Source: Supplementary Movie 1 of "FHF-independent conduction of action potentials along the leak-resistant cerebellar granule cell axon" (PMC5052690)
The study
The authors use biochemistry, voltage-sensitive dye imaging and computer modelling to study electrical signalling in mouse cerebellar granule cells, and the role of FHF proteins, which bind voltage-gated sodium channels.

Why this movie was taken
It shows one stimulated wild-type granule cell in primary culture. The cell was filled through a patch pipette with the voltage-sensitive dye JPW3028, re-patched at the soma and given a 2 nA, 0.2 ms current pulse. Images were taken at 5 kHz at 25 °C; data from 40 stimulations, given at 0.2 Hz, were averaged. Colour is each pixel's light intensity relative to rest, from 1.00 (dark violet) to 1.07 (white), as in the bar at the top. The inset is the voltage recorded electrically at the soma, with a 1 ms scale bar and a small white square on the trace. The cell has a soma, two dendrites and a branched axon, but none is labelled in the frames. Dye on internal membranes affects signal size, so colours are not directly comparable between compartments. One pixel of the original image is 3.5 µm.

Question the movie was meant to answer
Where and when does the dye signal change across the cell after the pulse, and how does this relate in time to the somatic recording?

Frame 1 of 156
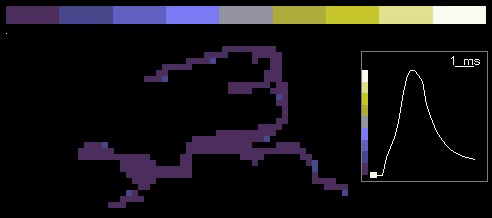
This is a single cerebellar granule cell at rest, its membrane polarised and its voltage-gated sodium channels mostly closed but available to open. Granule cells are tiny, electrically compact neurons that receive mossy fibre input on a few short dendrites and send spikes down a thin, unmyelinated axon. In neurons generally, sodium channels are concentrated near the start of the axon, so spikes usually begin there, then travel outward and back into the soma. FHF proteins bind these channels and tune their inactivation, helping to set how many remain available to fire.

The compartments are unlabelled. The swelling bearing two short processes is probably the soma with its dendrites, and the long, branching process the axon, but the thicker middle stretch keeps this uncertain.

The current pulse will charge the soma, and the dye will test where the active response starts and how it spreads. JPW3028 sits at its resting level in nearly every pixel; isolated pixels one step higher are scattered without a pattern, which fits noise rather than local depolarisation. The marker on the somatic trace is still on the flat baseline. The full trace already shows what follows: an initial rise, a steeper upstroke, a peak and a slower decay, suggesting passive charging followed by a spike.

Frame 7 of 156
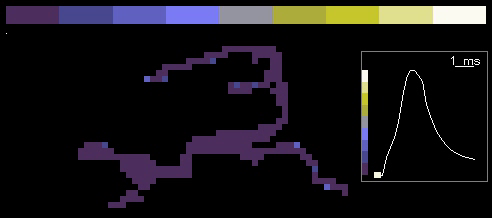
The granule cell is still at rest: the somatic voltage stays on its flat baseline, just before the rise, and no compartment shows a coordinated change in dye signal. Only one new camera sample has appeared, about 0.2 ms after the last.

A few single pixels in the thin outer branches now sit one or two steps above rest, while others that were raised have dropped back. These are unlikely to be local depolarisations. Charge spreads along a thin neurite within a fraction of a millisecond, so a 3.5 µm patch could hardly depolarise while its neighbours stayed at rest. The thin branches probably flicker more because they hold less dyed membrane and yield fewer photons, whereas the thicker stretches stay steady.

This sets the noise floor: in the fine branches, a real response will have to appear as a rise shared by adjoining pixels and sustained over successive samples.

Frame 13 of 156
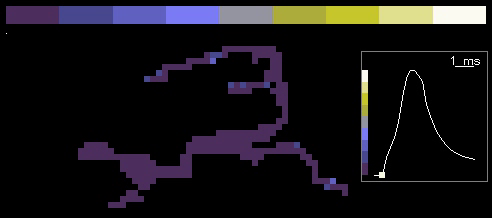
The granule cell is on the brink of its response but has not yet depolarised. One more 0.2 ms sample has brought the marker to the foot of the somatic rise, and the thick stretches, including the probable soma, remain at rest. The current pulse is therefore probably only just starting, with no charge yet on the membrane to open sodium channels.

A few neighbouring pixels in two fine branches are now raised together, one or two steps above rest, while other pixels have fallen back. This is still most likely noise: current injected at the soma must depolarise the proximal membrane before, or along with, the distal axon, yet the cell between these patches and the probable soma is unchanged. My earlier criterion of adjoining, sustained pixels thus needs tightening, since small clusters can arise by chance. A real response should be continuous along a neurite and grow over successive samples.

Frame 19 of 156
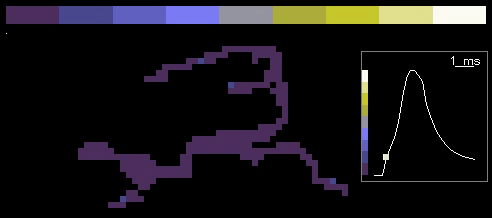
The injected current is now charging the granule cell's soma: the somatic voltage has left its baseline and climbed to a little under one-fifth of its eventual peak within one 0.2 ms sample. This fast first rise is probably mostly passive, with current filling the membrane capacitance before many sodium channels open. The trace bends to a gentler slope near this point, which could mark the end of the brief pulse, although voltage dropped across the pipette could also contribute to so abrupt a step.

JPW3028 does not yet report the depolarisation, as both thick stretches and nearly all the branches remain in the resting step. The soma is not necessarily silent: a small voltage change may fall below one colour step, especially where dye on internal membranes dilutes the signal, and the camera averages over its exposure.

The earlier raised clusters in the fine branches have largely vanished, supporting the noise reading. No site of active firing is visible yet.

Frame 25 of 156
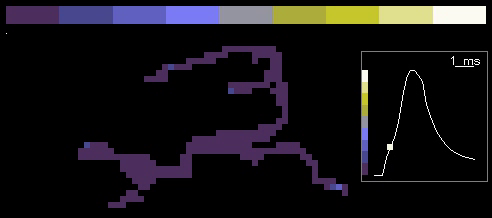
The granule cell's soma keeps depolarising after the stimulus has probably ended. One sample later, about 0.4 ms after the foot of the rise, somatic voltage has climbed from under one-fifth to just over a quarter of its peak, more slowly than in the first step. The pulse carries only about 0.4 pC, but granule cells in slices have a capacitance near 5 pF [PMC7002074], so that charge alone could shift the soma by tens of millivolts; the early rise need not involve any channels. A passive soma should nevertheless level off or sag once the pulse ends, as charge drains into the neurites. The continued climb therefore means either that inward current, probably through opening sodium channels, already outweighs the leak, or that the pipette is smoothing a faster step of charging. This movie cannot yet separate the two.

JPW3028 shows no active site. The thick stretches remain at their resting step, and the raised pixels have merely moved. A pair near one branch tip reaches one and two steps, but the neurite leading to it is unchanged, so it fails the continuity test and is probably noise.

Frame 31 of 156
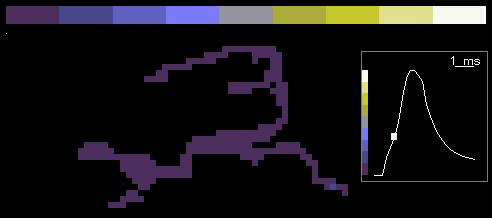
The granule cell's soma is still in the slow foot of its response, at the threshold of the upstroke. About 0.6 ms after the rise began, somatic voltage has gone from just over a quarter to a little over a third of its peak, a gain similar to the previous sample's. The trace steepens just ahead. With the pulse probably over for some 0.4 ms, the sustained climb fits inward sodium current outweighing leak and the loss of charge into the neurites, but slow settling of injected charge through the pipette would look much the same. The coming bend could mark regenerative opening of local channels or current arriving from a spike started in the axon.

JPW3028 still reports no coordinated depolarisation, not even in the neck beside the probable soma, which should follow the somatic voltage closely. The raised pixels in the thin processes have dropped back as somatic voltage rose, leaving one distal pixel a single step up, which supports noise. Electrochromic dyes generally respond within microseconds, so slow dye is an unlikely reason for the silence; more likely the signal is below one colour step, camera averaging and alignment with the trace delay it slightly, or part of the recorded rise is a voltage drop in the pipette rather than across the membrane.

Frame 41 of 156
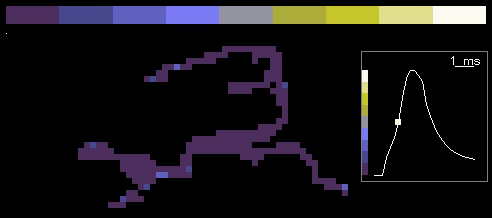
The granule cell's soma has entered the regenerative upstroke: in one 0.2 ms sample the voltage rose from just over a third to about half its peak, a larger gain than in either of the two samples before. With the pulse probably over for about 0.6 ms, this acceleration fits sodium channels opening in a self-reinforcing way, whether in the soma or in the axon and feeding current back.

JPW3028 now shows more raised pixels than one sample ago. Several lie around the probable soma, its short processes and the narrow neck joining it to the thicker middle stretch, where two adjoining pixels reach two steps. This could be the first optical sign of depolarisation, perhaps in the proximal axon if the neck is that. However, single pixels also rise in distal branches, most of the thick membrane stays at its resting step, and no rise is continuous along a neurite. Noise is not excluded, so the initiation site remains open; the next sample should show whether the neck holds and spreads.

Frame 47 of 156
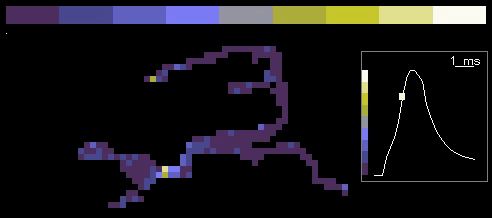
The granule cell now shows its first convincing optical depolarisation, in the neck beside the probable soma, as somatic voltage climbs in one 0.2 ms sample from about half to three-quarters of its peak. The neck pair raised one sample ago has held and grown into a connected run, strongest next to the soma and weaker into the near end of the thick middle stretch. This passes the continuity test, so the earlier pair was probably real signal. If the neck is proximal axon, sodium channels are probably opening regeneratively there, feeding current outward and back into the soma.

The ranking is not proof of initiation. Most of the somatic area stays at its resting step although the electrode reports strong depolarisation, so JPW3028 under-reports the soma, probably because of internal membranes. The short processes rise one or two steps, which fits passive spread from the soma. Beyond the thick stretch the branches show only scattered rises; one distal tip pixel is high, but the neurite leading to it is mostly at rest, so it is probably noise.

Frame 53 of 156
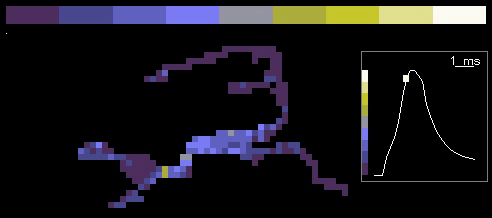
The depolarisation is now travelling outward from the neck, and the thick middle stretch responds as a whole within one 0.2 ms sample. JPW3028 rises two to three steps across most of it, weakening to about one step at the roots of both branches, while the far branches stay near rest. This order supports reading the neck and thick stretch as proximal axon, with sodium channels probably firing in sequence. The front covers roughly 35 to 45 µm, or about 0.2 m/s, plausible for a thin unmyelinated axon, though 5 kHz sampling and coarse steps make this approximate, and passive spread probably contributes ahead of it.

Somatic voltage climbs to just over nine-tenths of its peak, but more slowly than before, probably as sodium driving force falls, channels inactivate and potassium current grows. The soma's dye remains mostly at rest and its short processes hold a modest, more continuous rise, consistent with passive invasion. The lone bright tip pixel has dropped back, supporting noise.

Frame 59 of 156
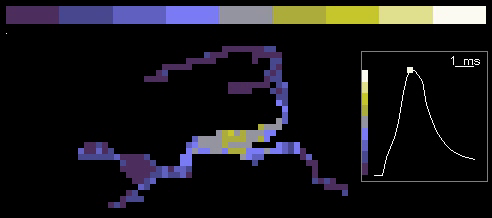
The spike now reaches the branches while the soma comes to its peak. In one 0.2 ms sample, JPW3028 in the thick middle stretch climbs from mostly two to three steps to about four to five, so this presumed axon is firing strongly. The root of the long branch reaches four to five steps, with a graded rise of one to three steps for some 40 µm beyond. This again suggests about 0.2 m/s, though passive current probably contributes to the faint leading edge. The other branch responds along its near part, while both far ends stay mostly at rest.

At the somatic peak, inward current balances outward current, including charge drawn into the neurites. The neck's signal has already fallen to one to three steps, as an early-firing site would if potassium current and sodium-channel inactivation were repolarising it. However, so deep a drop between two depolarised neighbours is electrically awkward in this compact cell, so noise may exaggerate it. The soma's dye still barely reports its large depolarisation.

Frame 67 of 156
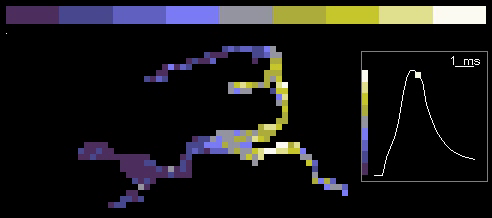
The spike is now sweeping out through the axon's branches while the membrane behind it repolarises. In the first of two samples, JPW3028 in the far two-thirds of the thick stretch rises to mostly five to six steps while its end near the soma is already falling, from about three to four steps to one to three. In the second, the whole stretch falls, to near rest beside the neck and about two to five farther out. Meanwhile the long branch and its side branch reach about four to eight steps and the other branch responds to its tip; the long branch's far end has only begun to rise. Sodium channels are probably opening at the front while inactivation and potassium current end the spike behind it.

The four-step level advances almost 30 µm in each sample, or about 0.14 m/s, so my earlier 0.2 m/s, taken from the faint leading edge, probably included passive spread.

The neck stays near rest, so its earlier drop was not just noise. Yet somatic voltage is still about 95% of peak. Such a gap is electrically awkward, so pipette filtering or alignment may delay the trace. The soma's weak dye signal cannot settle it, and its short processes have so far only eased to about one step or less.

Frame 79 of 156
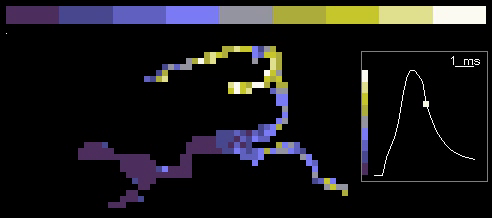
The spike has reached the outer axon, and the membrane behind it is repolarising in the order in which it fired. Over two samples, about 0.4 ms, JPW3028 in the thick stretch falls to mostly zero to two steps, with its end near the soma at rest, while the early part of the long branch drops to about three to four. Beyond its bend, that branch climbs to mostly five to eight steps and is only just rising at its tip. Sodium-channel inactivation probably keeps the trailing membrane refractory, so the spike moves one way.

The four-step level advances about 20, then 35 µm per sample, or 0.1–0.2 m/s; the gain may reflect charge building up toward a sealed end. The side branch stays high, perhaps for the same reason, while the other branch fades from its base outward.

Somatic voltage falls to about 90%, then 68% of peak, yet the adjoining neck is near rest and the short processes on the soma, which should follow it passively, have lost their faint signal too. This persistent lag strengthens the case for trace filtering or misalignment, though weak signals in these places could hide residual depolarisation.

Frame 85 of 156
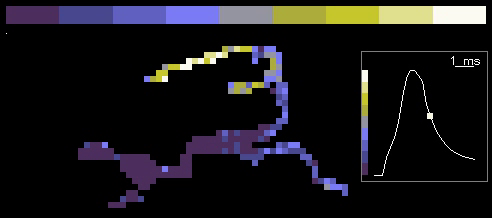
The spike has now invaded the visible far end of the long branch, leaving repolarising axon behind it. One 0.2 ms sample later, JPW3028 there has risen from mostly two to five steps to mostly five to eight, as sodium channels probably open in the last stretch. The bend falls to about three to five steps, the side branch to about two to six, and the other branch to about one to three except near its tip. The thick stretch is almost at rest. With inactivated channels behind it, the front should die out at a sealed end rather than turn back.

The soma is slower, falling only from 68% to 56% of peak. Its trace stays above half-peak for about 1.7 ms, against roughly 0.7 ms for the dye signal in the thick stretch. Misalignment alone cannot explain this, since a time shift cannot widen a spike; pipette filtering or genuinely slower somatic repolarisation must contribute, although the dye's coarse lowest step trims the edges of a weak signal and makes the axonal spike look somewhat briefer.

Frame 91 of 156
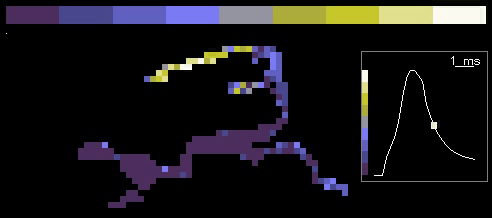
The spike has nothing visible left to invade, and the axon is now repolarising from its proximal end outward. In one 0.2 ms sample, JPW3028 in the far part of the long branch eases to mostly five to seven steps, just past its maximum, while the bend drops to about two to three and the trunk below it to about zero to two. The side branch loses much of its signal but unevenly, probably noise in thin membrane; the other branch is at or near rest except at its tip. Closing sodium channels and potassium current probably drive this recovery. No second rise appears behind the front, so there is no sign of reflection.

Somatic voltage is about 48% of peak, yet the thick stretch has reached rest. A half-depolarised soma should still pass detectable current into so near a stretch, where half the peak would be about three steps. That favours a trace slowed by the pipette over a soma that is genuinely slow, without excluding the latter.

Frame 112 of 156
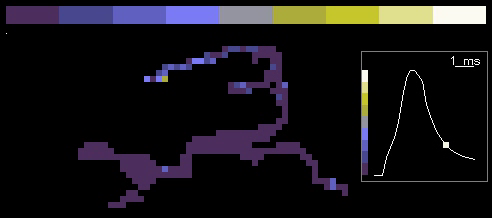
The axon is finishing its recovery, with the far end last, as expected if each stretch repolarises in the order it fired. Over about 0.6 ms (three samples), JPW3028 in the far part of the long branch falls steadily, by about one and a half steps per sample, from mostly five to seven steps to about one to three. The bend, side branch and other branch reach rest apart from scattered pixels. One pixel near the tip is still at five steps but has come down smoothly with its neighbours, so it may be late-recovering membrane rather than noise. Potassium current through unblocked channels probably drives the fall. The far end stayed above half-maximum for roughly 0.8–0.9 ms, so the spike stayed brief along the axon. The colour scale stops at rest, so any after-hyperpolarisation would be hidden.

Somatic voltage instead eases from 48% to about 40%, 33% and 29% of peak. This decelerating, roughly exponential tail, with a time constant near 1 ms, resembles charge draining through a resistance, in either the membrane or the pipette circuit. The thick stretch remains at rest, so pipette slowing still seems likely.

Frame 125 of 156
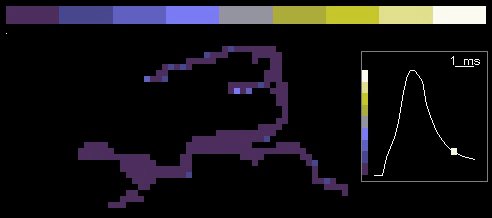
The axon has essentially completed its recovery: over about 0.4 ms (two samples), JPW3028 in the far part of the long branch falls from mostly one to three steps to mostly rest, with scattered one-step pixels. Just short of the tip, one pixel eases to four steps and then one, completing a smooth decline, so this membrane may be the last to repolarise. The very tip behaves differently: it climbs to five steps after having already been at rest and then drops to two while its neighbour stays at rest, which fits noise in thin membrane. Isolated pixels in the side branch reach two and three steps, slightly more than the flicker before the stimulus, but do not join up. No second wave appears, so this spike triggers no visible reflection or repeat firing.

Somatic voltage eases only from about 29% to 26% and then 23% of peak. At this pace the time constant is nearer 1.7 ms, so a single tail near 1 ms is too simple. One pipette filter settling to rest would not slow in this way; a small residual somatic depolarisation probably adds to it, which the dye's coarse steps could miss.

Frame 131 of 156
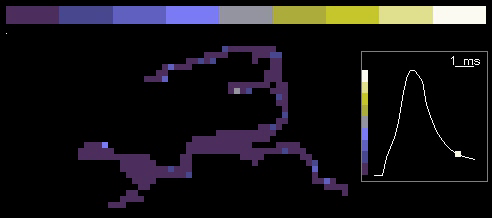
The axon is back near rest and stays there, while the soma still loses its last depolarisation. In one 0.2 ms sample, somatic voltage eases from about 23% to 20% of peak, a pace that still fits a time constant near 1.7 ms. This slow tail probably reflects charge leaking across the membrane, with the pipette perhaps contributing.

JPW3028 has dropped to rest at the very tip of the long branch, so its late signal did not last; a pixel just short of it holds two steps. The other raised pixels are scattered. One in the side branch climbs to four steps, but its neighbours are at or near rest, and a lone three-step pixel in a short process beside the soma has no partner. These exceed the flicker seen before the stimulus yet fail the continuity test, so they are still probably noise, perhaps larger this long after the resting reference was taken. The thick stretch stays at rest, but 20% of its earlier signal would be only about one step, so a small residual depolarisation shared with the soma could escape detection.

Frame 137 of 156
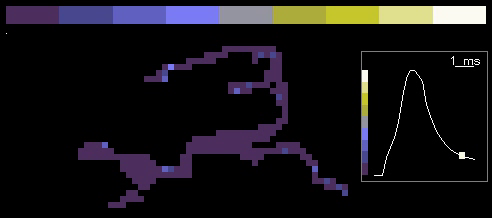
The granule cell stays quiet along its axon while its soma drifts slowly toward rest. In one 0.2 ms sample, somatic voltage eases only from about 20% to 19% of peak. The remaining trace gives a time constant near 3 ms, so my 1.7 ms was another point on a decay that keeps slowing. Potassium channels opened by the spike are probably closing, which raises membrane resistance and leaves charge to leak more slowly through resting channels. A small persistent sodium current could also prolong the tail, and the trace cannot separate the two.

JPW3028 remains at rest throughout the thick stretch. The high side-branch pixel falls from four steps to two, supporting noise. Two adjoining neck pixels reach one and two steps, and three near the end of the long branch reach one to three, but neither cluster spreads. With somatic voltage falling, these are more likely flicker than a new spike, though weak residual depolarisation could contribute.

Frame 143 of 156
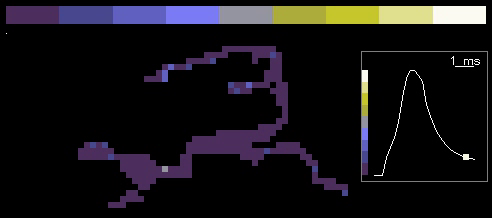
The granule cell remains in its slow recovery, with no second spike. In one 0.2 ms sample, somatic voltage slips only from about 19% to 18% of peak, still near a 3 ms time constant, as expected if the spike's potassium channels have mostly closed and charge drains through a high resting resistance. The sodium channels that fired are probably still partly inactivated, which would help keep this residual depolarisation from reaching threshold.

The neck is the place to check for re-firing, and one pixel there climbs from two steps to four. However, its partner falls back to rest, whereas at the first spike the pair grew together into a run as somatic voltage rose. This is therefore probably noise.

The three raised pixels near the end of the long branch even out at about two steps each. Their persistence makes slight residual depolarisation harder to dismiss, but the signal neither grows nor fills the branch, so flicker remains likelier.

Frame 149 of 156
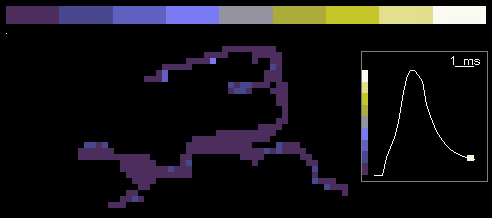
The granule cell does little more than leak charge now: somatic voltage slips from about 18% to 17% of peak in one 0.2 ms sample, and no second spike starts. That slow pace fits the spike's potassium channels having largely closed, leaving a high resting resistance, though a small persistent sodium current cannot be excluded.

The presumed proximal axon is not re-firing. The neck pixel that had reached four steps drops back to rest, leaving only two separate one-step pixels nearby, which supports noise.

Of the three raised pixels near the end of the long branch, two hold at two steps and one returns to rest, while a lone pixel nearer the bend reaches three. One-step patches remain in the side branch, the other branch and a short process beside the soma, but the thick stretch stays at rest. In the fine branches, raised pixels are now about three times as numerous as on average before the spike's upstroke. A slight residual depolarisation could contribute, as could noise that grows with time from the resting reference; none of the patches spreads, so the movie does not separate these.

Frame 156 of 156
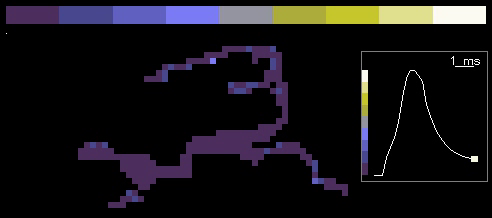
The granule cell ends the movie still slightly depolarised at the soma but with no sign of firing again: somatic voltage slips from about 17% to 16% of peak in one last 0.2 ms sample, probably as charge leaks through a high resting resistance. JPW3028 returns to rest throughout the neck, confirming that its late flicker was not a second spike. A few more single pixels reach one step in the long branch, but the pair near its end fades from two steps to one and the three-step pixel stays isolated. One-step pixels in the fine branches are now clearly more common than before the stimulus, from slight residual depolarisation or from noise that grows after the resting reference.

Across the movie, the earliest clear dye signal arose in the neck, probably proximal axon, during the somatic upstroke, then swept to the distal branches, with recovery following in the same order. The short processes on the soma, probably dendrites, rose only about one step at about the same time as the neck, as passive invasion would produce. This supports axonal initiation, but the soma's weak dye signal leaves its own contribution unresolved. One wild-type cell also cannot show what FHFs do.

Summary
A granule cell turns charge at its soma into an all-or-none spike when voltage-gated sodium channels open regeneratively; inactivation and potassium current then end it. Times run from the foot of the somatic rise (frame 13). Somatic voltage first climbed to just over a third of peak by 0.6 ms; because the pulse lasts only 0.2 ms, the later part reflects sodium current or slow settling through the pipette. As the upstroke steepened, JPW3028 first rose as a connected run in the neck beside the presumed soma, probably proximal axon, at 1.0 ms, while the presumed dendrites rose weakly, by about one step. Depolarisation filled the thick stretch by 1.2–1.4 ms, entered both branches by 1.4 ms, filled much of them by 1.8 ms and reached the long branch's end by about 2.4 ms, moving at about 0.14 m/s. Recovery followed the same order: the thick stretch was at rest by 2.6 ms and the far end mostly by 3.6 ms. Somatic voltage peaked at 1.4–1.6 ms and was still about 15–16% of peak at 4.6 ms. No second spike or reflection appeared.

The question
The movie answers this partly. The order along the axon is clear: neck (frame 47, possibly 41), thick stretch (53–59), branches (59–67), then distal axon (79–85), with recovery in sequence (67–125). The neck rise coincides with the somatic upstroke, at about half to three-quarters of peak; the thick stretch is strongest around or just after the somatic peak, and the far branch responds during somatic decay. The presumed dendrites rise with the neck but stay near one step and are at rest by frame 79. This supports spike initiation in the proximal axon, outward conduction and passive spread into the dendrites. It does not prove it: compartments are unlabelled, the soma's dye barely reports its depolarisation, stimulus current also charges the neck, and 0.2 ms sampling with coarse steps limits onset timing.

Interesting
1. Somatic voltage stays above half-peak for about 1.7 ms, but dye in the thick stretch for only about 0.7 ms. The axon may repolarise faster, or the pipette may slow the trace. Correcting the trace for a single filter of 0.3–1 ms moves its peak to about 1.0 ms, when the neck is at its strongest, but only a filter near 1 ms makes its fall as early as the neck's. I am confident of the mismatch, not its cause. Test: better-compensated somatic recording, or axonal whole-cell recording, alongside imaging.

2. The spike invades both main branches and the side branch, so conduction seems secure at these branch points (moderately sure). Averaging 40 trials could hide occasional failures. Its speed is below the 0.3 m/s assumed for parallel fibres elsewhere [PMC6733576], as the cool bath and culture might explain. Test: single-trial imaging at higher stimulus rates and near 37 °C, with FHFs removed to ask whether sodium-channel inactivation limits this security.

3. Somatic decay keeps slowing, from a time constant near 1 ms to about 3 ms, and scattered raised pixels in the fine branches are more common at the end than before the pulse. Potassium channels may close and leave charge to leak through high resistance, or persistent sodium current may contribute (low confidence); growing optical noise could explain the pixels alone. Test: compare tails with potassium-channel blockers, a persistent-sodium-current blocker, and passive steps measuring the membrane time constant, with unstimulated image series as the optical control.

